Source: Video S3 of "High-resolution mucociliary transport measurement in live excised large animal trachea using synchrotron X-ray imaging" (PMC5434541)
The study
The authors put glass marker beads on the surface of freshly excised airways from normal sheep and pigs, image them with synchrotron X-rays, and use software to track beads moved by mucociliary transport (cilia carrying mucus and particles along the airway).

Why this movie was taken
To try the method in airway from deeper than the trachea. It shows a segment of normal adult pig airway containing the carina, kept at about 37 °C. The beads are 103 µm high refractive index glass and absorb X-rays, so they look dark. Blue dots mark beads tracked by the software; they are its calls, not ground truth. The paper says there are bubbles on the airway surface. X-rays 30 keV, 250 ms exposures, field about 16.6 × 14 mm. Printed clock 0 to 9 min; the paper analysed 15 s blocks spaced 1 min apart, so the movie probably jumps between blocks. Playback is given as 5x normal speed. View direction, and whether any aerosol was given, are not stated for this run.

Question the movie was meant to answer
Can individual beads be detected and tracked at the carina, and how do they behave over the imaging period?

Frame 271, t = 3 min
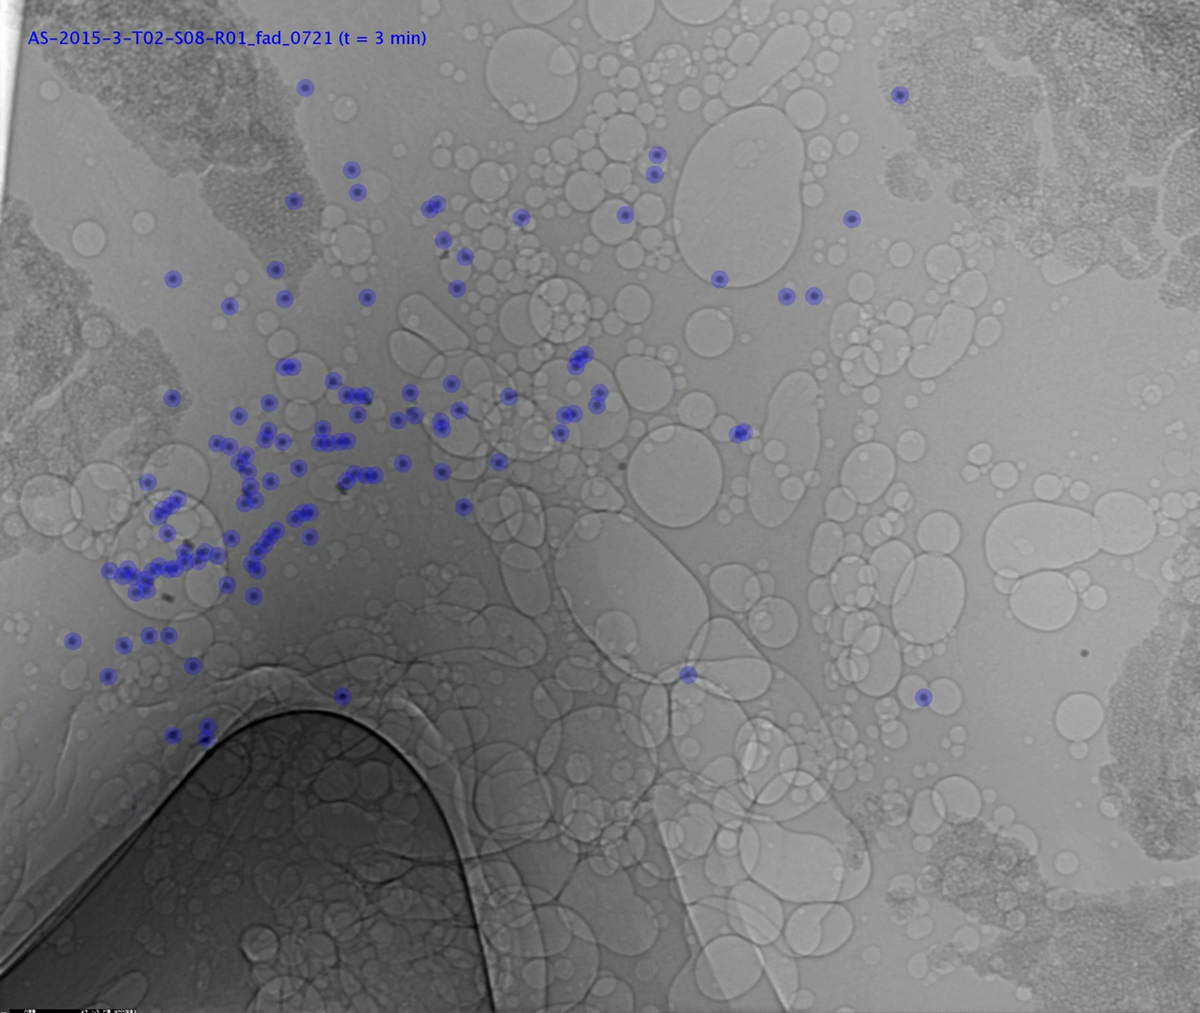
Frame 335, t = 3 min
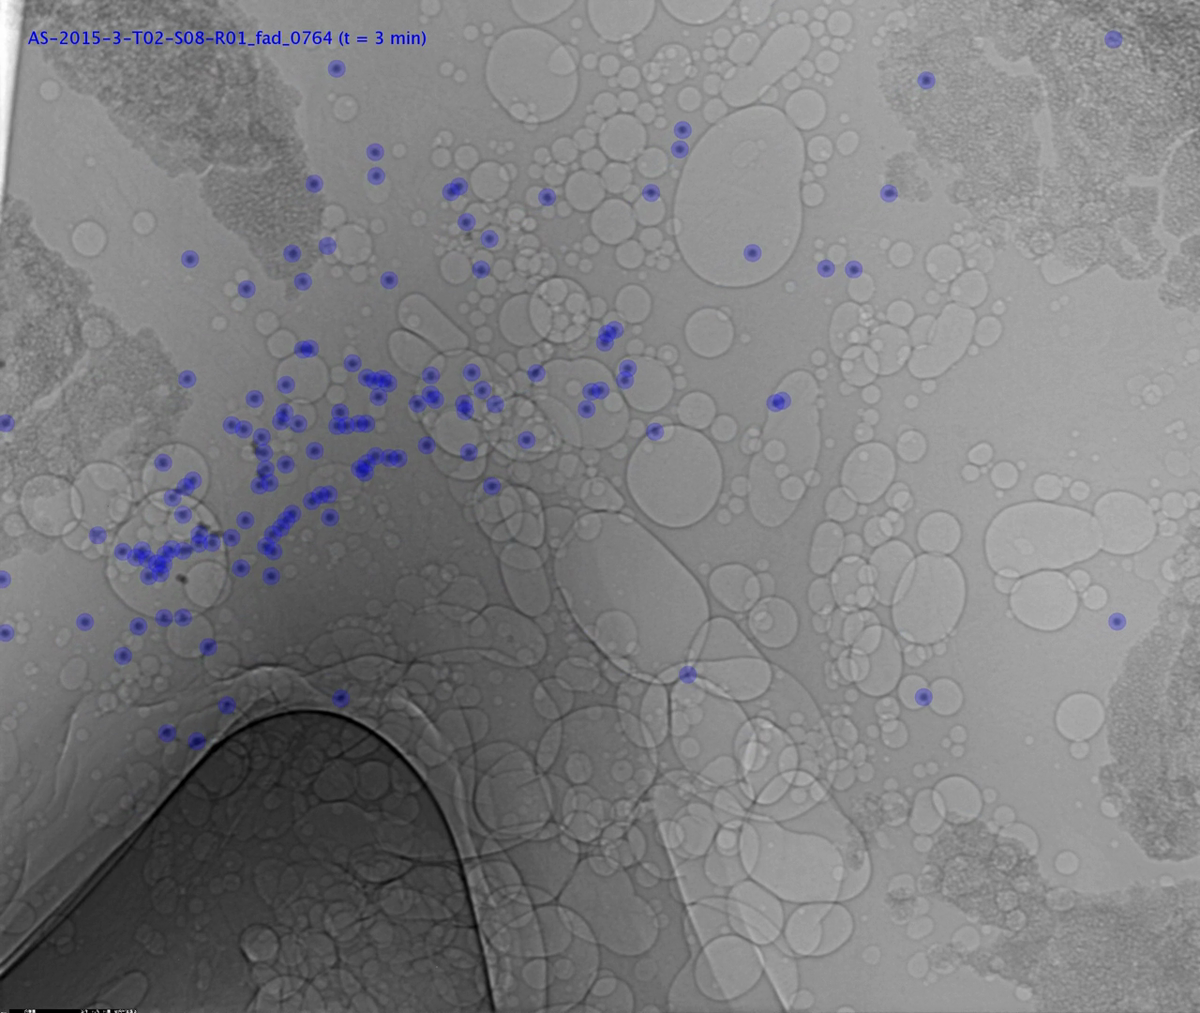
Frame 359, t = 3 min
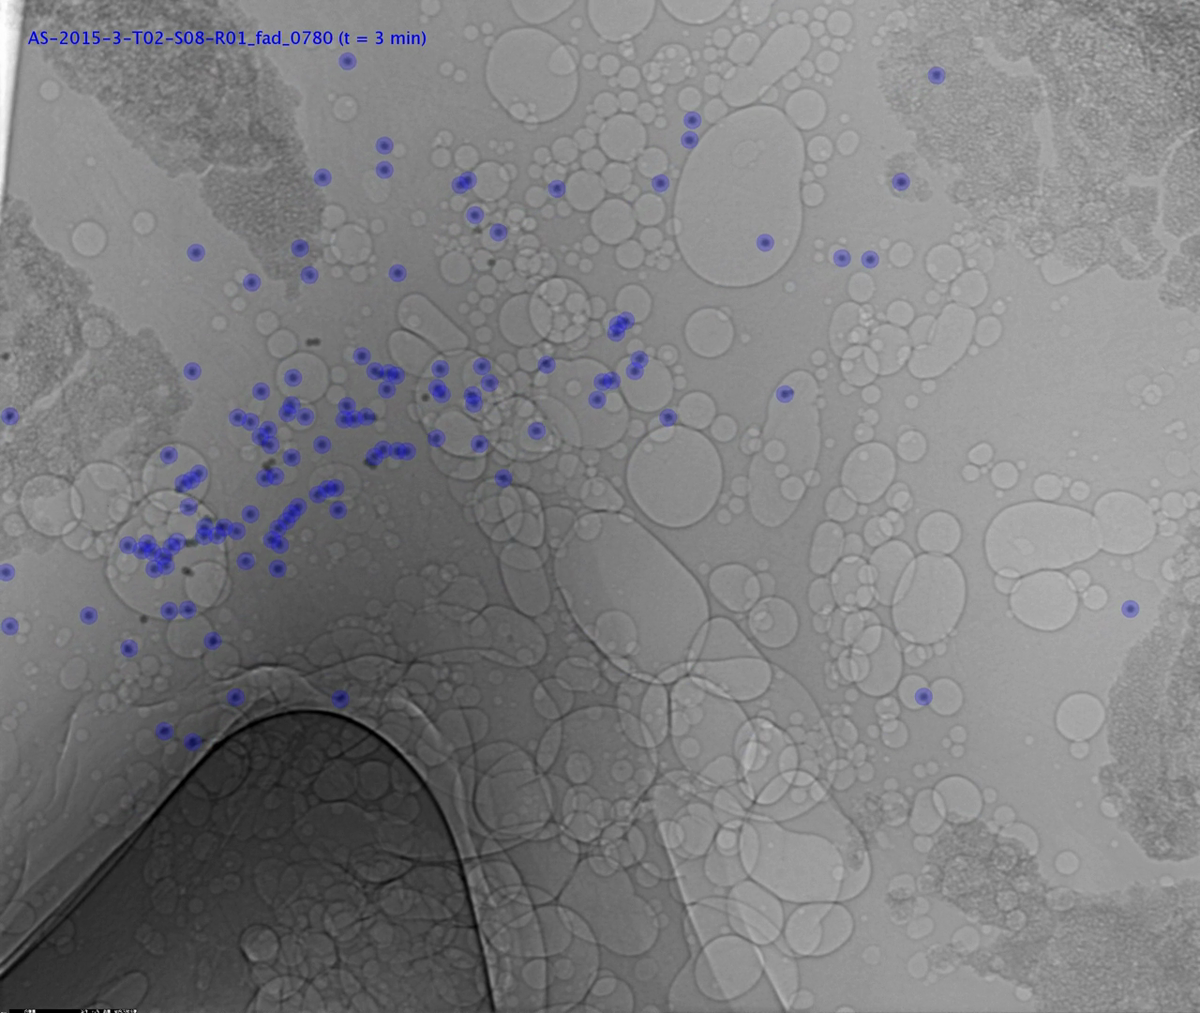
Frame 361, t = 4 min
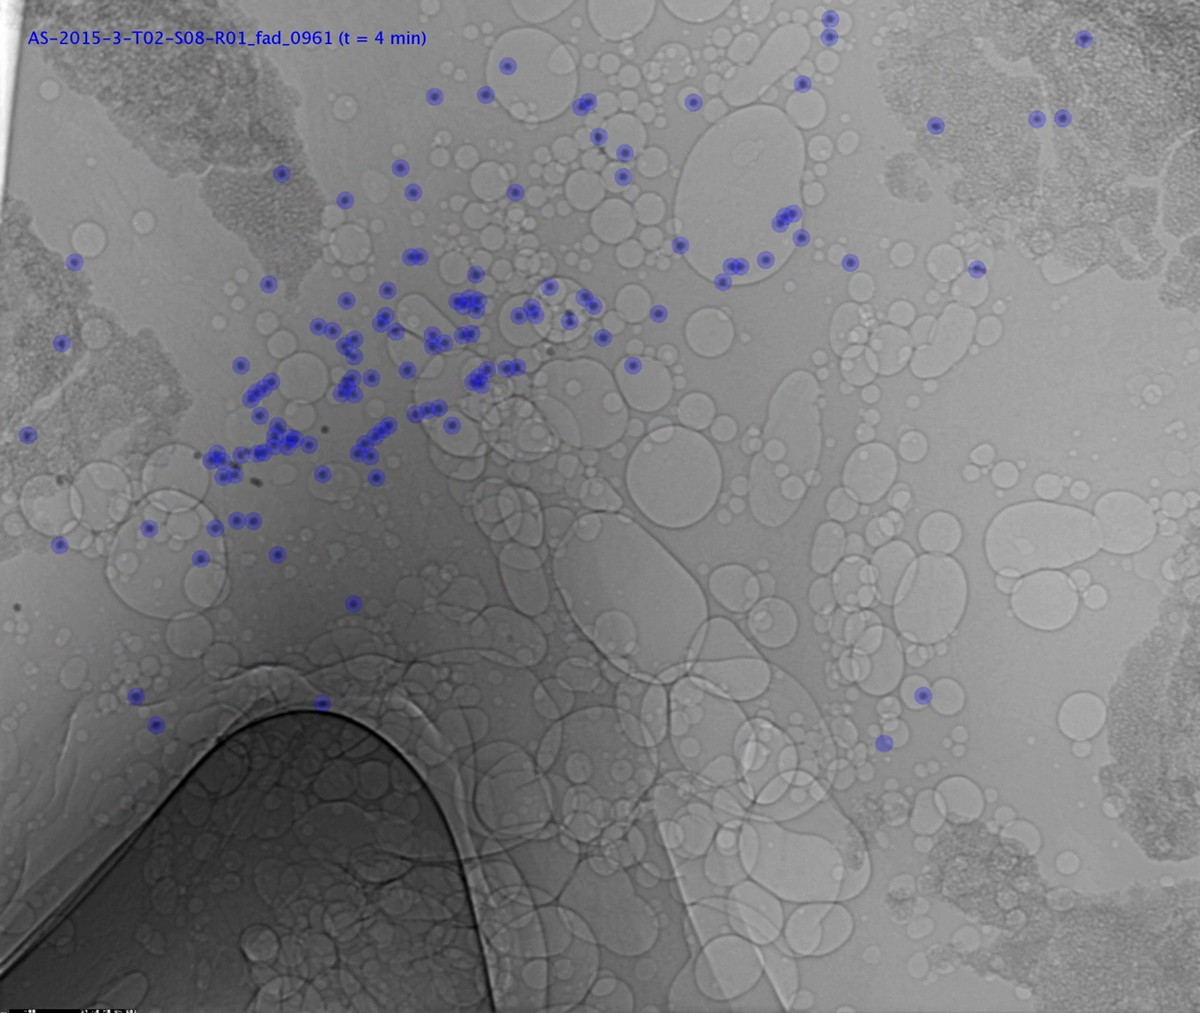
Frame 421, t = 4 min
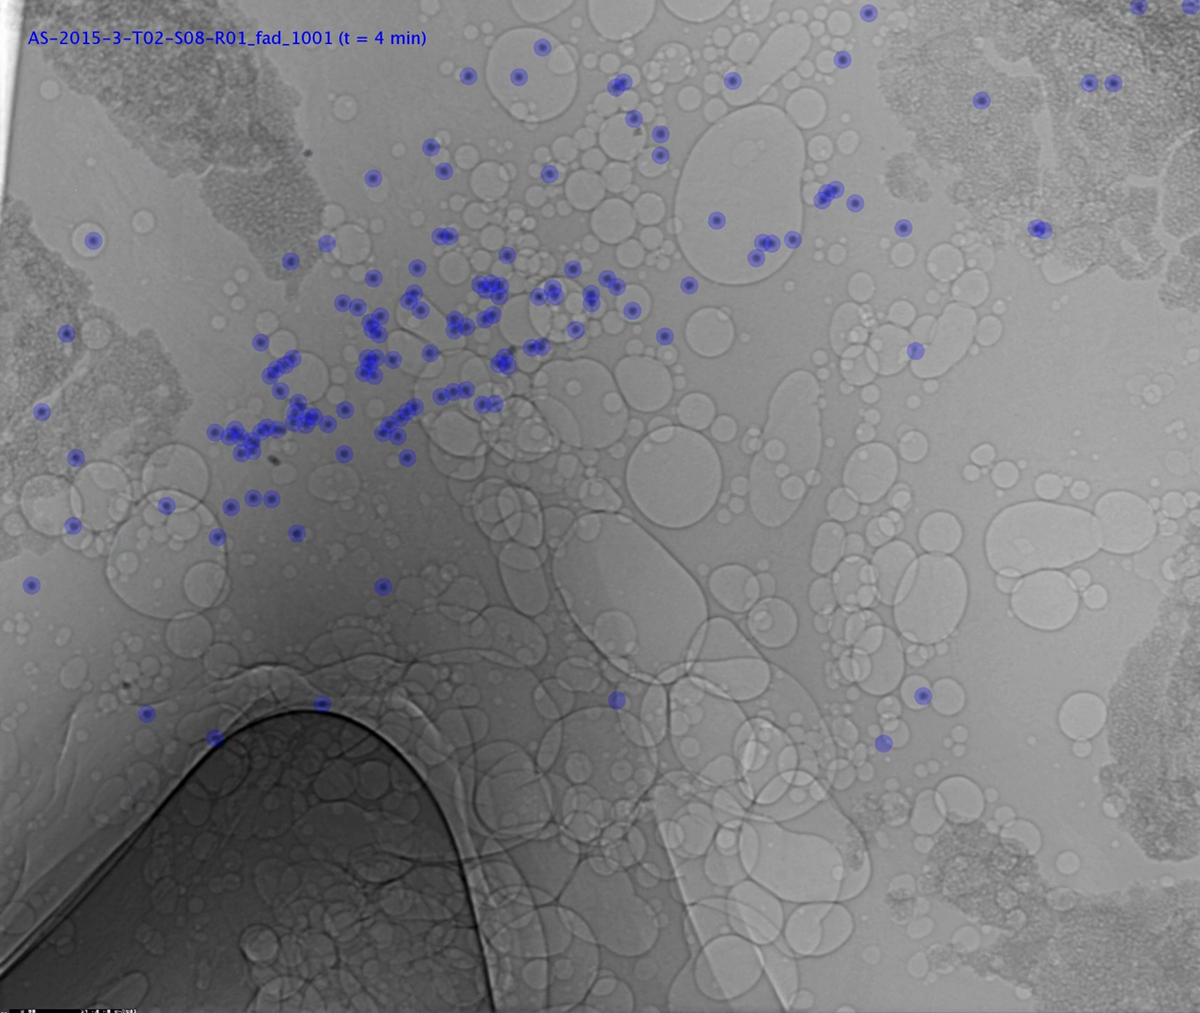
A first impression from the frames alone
A sharp dividing line and a turning path suggest an organised ciliary eddy at the carina. Seen in frames: two touching beads separate at 3 min, one joining the main stream and the other moving away, so the dividing line lay within about a bead diameter. Four beads then follow the departing route one after another. At 7 min one has turned to climb parallel to the main stream, and one probably rejoins it by 9 min (matched across a gap). The path turns in one consistent sense and lasts for minutes. Known from other work: swirling ciliary flows occur in cultured airway epithelium. Inference: the branching geometry may fix an eddy here, delaying clearance and retaining particles. Opposing walls overlapped in projection remain possible for the early part.

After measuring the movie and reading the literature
Four beads cross the main stream, no closed eddy
In one X-ray movie of pig airway, four beads leave the edge of the carina across the main stream; at least two of them had slowed and reversed near the edge, but the bead said to rejoin the stream is probably a different one, so two facing walls seen through each other fit better than a closed swirl, though depth was not measured.

Depth was not measured, so any account of walls here is inference, and one check went against my simplest version of it.

Most beads at this pig carina ride one broad stream up and right. The first reader saw a few leave the ridge in another direction and inferred a sharp dividing line and a fixed ciliary eddy. I measured bead positions from the pixels, independently of the blue markers.

The departing route is real: four beads leave the margin between 3 and 7 min, moving up-left while the neighbouring stream moves at 45-58°, and they speed up to about 40 µm/s. Drift is under a pixel.

The two features that suggested an eddy do not hold. The 'touching' pair are overlapping marker discs; the beads are about 190 µm apart and probably came from opposite directions. The bead that 'turned' is probably another bead: a third, unmarked one fades out at the left edge in frames 631-637, where the leading departing bead should be. On position alone the reader's match was also possible, so this is likely, not certain.

At 7 min, one climbing and one departing bead pass at 88°, 158 µm apart, undeflected; the second gets within 4 pixels of the first one's earlier place. That is awkward for one steady sheet and easy for two surfaces. It is one event among 172 close pairs; the trachea movies gave none in 128 and 10, which is too few to separate them.

Two of the four beads have a clear earlier path: they ran or crept right along the margin, stalled, reversed, came within 3 pixels of the edge line and then left it. Leaving again from the edge fits beads rounding a rim seen in projection. But one bead reversed along the margin 240-400 µm before the edge, which projection alone does not give. A real change of transport direction on the ridge is needed too, and its path makes most of a clockwise loop. None of the four is seen to close one.

The paper mounts trachea as tubes imaged across and reports circumferential bead motion in pigs; of the carina it says only that beads could be tracked, with one still, Fig. 7. Additional file 4 does not show it. Swirls are known in culture.

I favour two superimposed surfaces linked at the margin (65%), with a one-surface turning or stagnation point next (15%). What is left is small: a slow turning place at one carina, two beads reversing and four leaving. A second view at 90° or a tomogram would settle it.

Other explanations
1) Closed ciliary eddy on one surface, about 8%. For: bead C turns clockwise through most of a loop; 4 beads share a route over minutes. Against: 0 of 4 departing beads is seen to close the loop; one (B) heads across the main stream undeflected 158 µm from A. A turn outside the field is not excluded.
2) One surface with a real turn or stagnation point at the margin and flow changing in time, about 15%. For: the along-margin reversal away from the edge; the same area has both directions at different minutes. Against: both directions occur together at 7 min with ~64 µm/s relative speed (vector difference) over 158 µm.
3) Separate mucus strands or depths over one wall, about 12%. For: strands are known in pig airway; would allow passing beads and reversals. Against: 2 of 2 reversing beads come within 3 px of the edge, which strands do not predict.
4) Drift, mis-tracking or splicing. Rejected for within-block directions. Gaps plus the unmarked third bead probably explain the apparent turn to rejoin.

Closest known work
Nearest, opened: PMC5434541 (source): pig beads typically move circumferentially towards the ventral wall of a tube imaged through both walls. Same: sideways transport round a pig airway. Left as new: two beads slowing and reversing at the carinal margin, and four leaving it across the main stream, in one specimen.
PMC5799192 (passages opened): ciliary and mucus swirls, 10 µm to 6 mm, in human bronchial culture. Same as the proposed eddy; differs in flat culture with circular paths seen.
PMC9060506 (passages opened): abrupt recoil of microdisks in CF pigs by CT. Same: reversal. Differs: fast, ~2 cm, CF; here 4-7 µm/s in normal tissue.
PMC6662859 (passages opened): rat trachea bead transport; searched words found only references.
PMC7242329 (abstract only): ciliary alignment in culture.
PMC3926068 (Hoegger 2014): not in the open collection, not read.

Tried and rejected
Drift. The climbing bead as the departing bead: allowed by place alone, but it leaves the unmarked edge bead without a source. My first account, that reversal happens at the edge line: corrected, the reversal of C is 240-400 µm short of it. Constant-velocity linking over gaps: median nearest error 16 px, 90th percentile 37 px, so only sparse links are used. Crossing test: only 1 event, weak control in S2 (10 pairs). Positive controls: the same tracker recovers about 50-100 main-stream tracks per block in blocks 0-6; the left-edge test also finds a known departing bead. A stalled spot near (213,745) may be mixed with static texture, so that bead's earlier path is left unclear.

